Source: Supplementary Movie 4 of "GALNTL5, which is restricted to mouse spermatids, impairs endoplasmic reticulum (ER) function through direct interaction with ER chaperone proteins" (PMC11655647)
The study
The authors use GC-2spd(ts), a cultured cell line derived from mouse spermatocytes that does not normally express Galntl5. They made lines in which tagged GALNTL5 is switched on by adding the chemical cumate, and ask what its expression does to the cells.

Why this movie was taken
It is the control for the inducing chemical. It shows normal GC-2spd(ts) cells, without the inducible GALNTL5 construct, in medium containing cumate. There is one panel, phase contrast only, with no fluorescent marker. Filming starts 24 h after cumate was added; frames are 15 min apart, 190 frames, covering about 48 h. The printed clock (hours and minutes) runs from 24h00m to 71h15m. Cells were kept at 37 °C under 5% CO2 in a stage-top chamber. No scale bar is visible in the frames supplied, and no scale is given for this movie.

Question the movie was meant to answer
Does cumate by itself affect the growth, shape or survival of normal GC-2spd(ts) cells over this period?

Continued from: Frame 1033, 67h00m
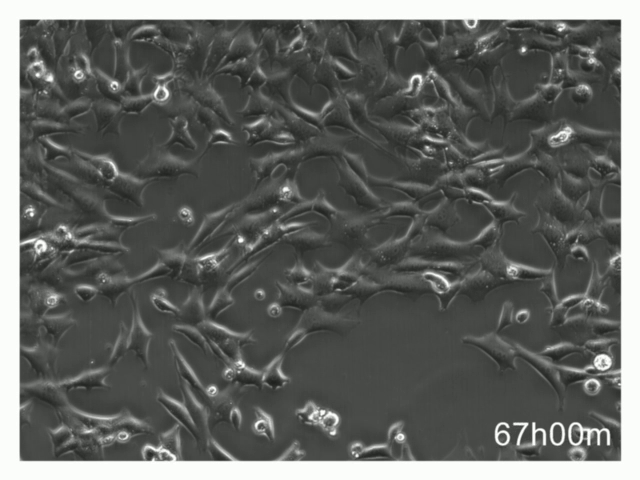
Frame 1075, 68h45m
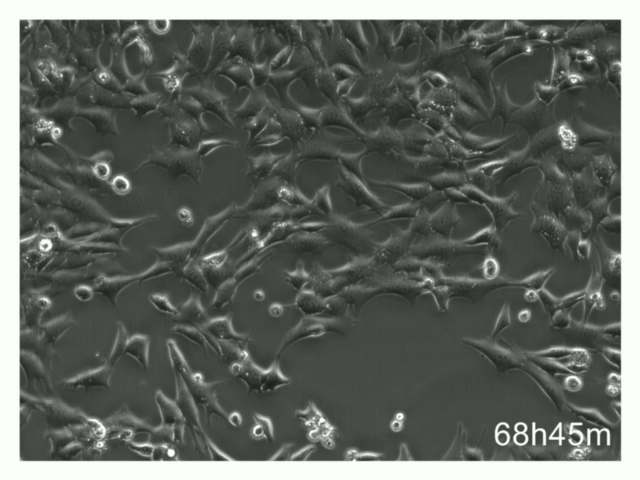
The GC-2spd(ts) cells continue to enter mitosis in cumate, while some earlier losses become clearer. In the lower right-hand strand, a flat cell is still spread at 67h30m, has retracted by 67h45m and is a smooth oval by 68h30m, probably entering mitosis. At upper left, two bright spheres lie side by side by 68h30m. The second first appears as an angular, contracting cell at 68h00m, so this is probably a neighbour rounding up rather than a cleaved pair.

The very large right-edge cell abruptly loses its brightness between 67h15m and 67h30m, leaving a swollen granular ghost. That suggests membrane rupture and loss of cytoplasm, strengthening the case for death. Near the bottom, one end of the snapped band keeps an angular, attached margin, while the round cell beside it lobes by 68h30m, so a late division there is possible.

The pinched cell in the lower strand sets free a small round body by 67h30m that does not spread, while an elongated part flattens beside it; uneven division or loss of a fragment could explain this. The stalked cell turns granular by 68h45m, its fate open. Most cells remain spread.

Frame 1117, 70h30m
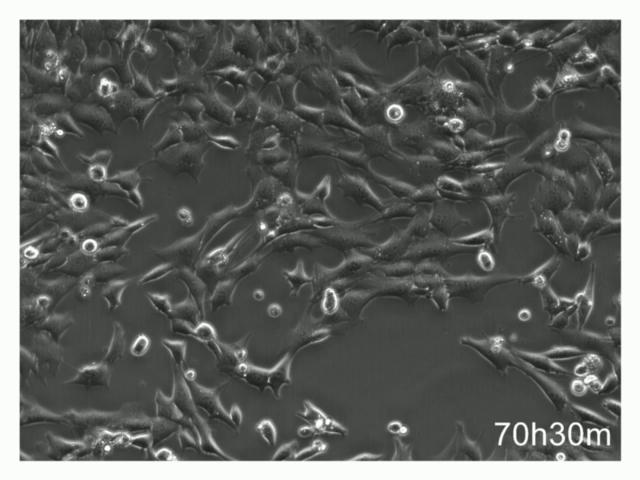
The GC-2spd(ts) cells are rounding up in a new wave of division in cumate, close to 72 h after it was added. At lower left, a flat angular cell is spherical by 69h00m and oval at 70h30m. In the lower arched strand, another rounds from 69h00m to 69h45m, then lengthens and narrows at its middle by 70h30m. Both are probably in anaphase or early cytokinesis, when the spindle elongates and an actomyosin ring contracts. Cells at upper centre and in the left strands become spheres by 70h00m or 70h30m, with their divisions still to come.

Of the two neighbouring spheres at upper left, one blebs at 69h15m and flattens into slender, attached cells by 70h00m, while the other stays round, supporting two separate mitoses. The granular, stalked cell forms a doublet at 69h15m, then re-spreads, favouring mitotic exit. Near the bottom, the lobed round cell settles back into an angular, spreading cell around the old bright bodies by 69h30m, so living cells are carrying remnants there. The right-hand oval stays smooth and round for more than two hours and remains unresolved.

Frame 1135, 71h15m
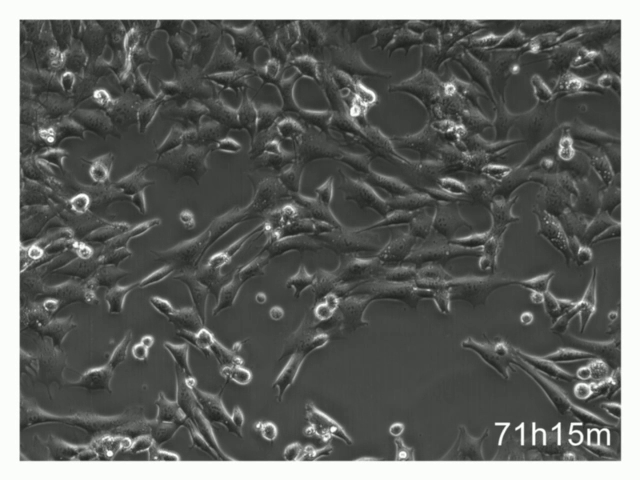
The GC-2spd(ts) cells are still dividing as the recording ends, after about 71 h in cumate. The lower-left oval cell becomes a doublet by 71h00m, with one lobe smaller. In the lower arched strand the narrowed cell is cleaved by 70h45m, and both partners are still round at 71h15m. Both fit my cytokinesis reading. The unresolved right-hand oval lobes at 70h45m and is nearly flat by 71h15m, supporting mitotic exit, though two daughters are not clear. At upper centre, a gap opens between 70h30m and 70h45m as a flat neighbour recoils, and the sphere, now lobed, is carried along with it; division or breakdown is possible.

The strand below the arch also breaks, between 71h00m and 71h15m: where two stretched cells met, one recoils into an oval and its partner swings straight as a spindle. Contractile tension overcoming a weakening contact would explain this, perhaps as the first cell enters mitosis.

Throughout, most cells stayed attached, motile and dividing amid scattered deaths. Cumate alone therefore shows no obvious toxicity, but subtle effects would need counts against cumate-free cells.

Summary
GC-2spd(ts) cells live here as an adherent, crawling, proliferating population. Actin-based protrusions and adhesions keep them flat; for mitosis they retract, round up, cleave and re-spread, often within one to three hours. At 24h00m spread cells leave wide bare areas. Divisions run throughout, from a doublet at 24h15m and completed pairs by 26h45m and 28h45m to fresh cleavages at 70h45m and 71h00m. One cell rounds by 51h30m and gives two daughters by 52h30m, tethered meanwhile by a retraction process; three neighbours round together by 56h45m, and their sites are spread again by 59h45m. Migrating cells build, break and rebuild contractile strands, and by 63h45m and 71h15m denser, partly aligned sheets border the remaining space. Some cells probably die. From 43h45m to 50h15m at least five flat cells collapse in place into granular bodies; a large left-hand cell breaks down by 57h, and a very large right-edge cell becomes a ghost by 67h30m. Most cells remain attached and motile, and some are still dividing at 71h15m.

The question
The movie answers partly. Cumate alone causes no obvious arrest, lasting change of shape or mass death in normal GC-2spd(ts) cells. Cell-covered area rises steadily from roughly half the field to about four fifths, divisions continue throughout, and the cells keep their polygonal, stellate and spindle shapes. Cell influx could add to local density, but the observed cleavages show real proliferation. Bright compact bodies, which mix mitotic cells with lasting remnants, rise faster than cover, from about 2 to 4 per field before 36h to about 17 to 23 after 48h, so scattered losses accumulate; crowding, imaging stress or normal turnover could cause this. In the companion movies, the uninduced inducible line without cumate becomes nearly confluent by about 72 h and also carries bright rounded and granular bodies, whereas the same line with cumate stays sparse and increasingly rounded. That makes cumate alone an unlikely cause of the latter, but these are different lines, densities and settings. Without cumate-free normal cells, replicates or a death marker, a modest effect on growth or survival cannot be excluded, nor can effects during the unfilmed first 24 h.

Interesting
1. Some cells round up and re-spread without two clear daughters. The very large cell is pinched into unequal lobes at 30h30m yet looks like one broad cell from 31h30m, as if its furrow regressed. Mitotic slippage or failed cytokinesis could generate polyploid cells, plausibly tolerated given large T antigen and altered p53. Confidence: moderate for that cell, low to moderate in general, because overlap hides daughters. Test: histone–fluorescent protein and membrane imaging, plus DNA content.

2. Blebbing rounded cells often recover, as at 46h00m–46h45m and 69h15m, after passing through a smooth sphere. Flat cells that turn grape-like within one 15-minute step, as at 43h45m, 48h00m and 50h15m, condense or fade instead. The path into blebbing may therefore separate mitotic exit from apoptosis, whereas single phase images would overcount deaths, including in GALNTL5-expressing lines. Confidence: fairly high for recovery, moderate for the rule and mechanism. Test: track a caspase-3/7 reporter, membrane-impermeant dye and histone marker together.

3. Rounded cells can keep a process that later seems to guide re-spreading (60–64h), while strands arch around persistent bare space and one parts at 71h15m with both sides recoiling. Retained adhesions may preserve position, and contractile tension may shape the sheet. Confidence: moderate for guidance, low to moderate for tension. Test: image paxillin or integrin, laser-cut processes and strands, and mildly inhibit myosin.

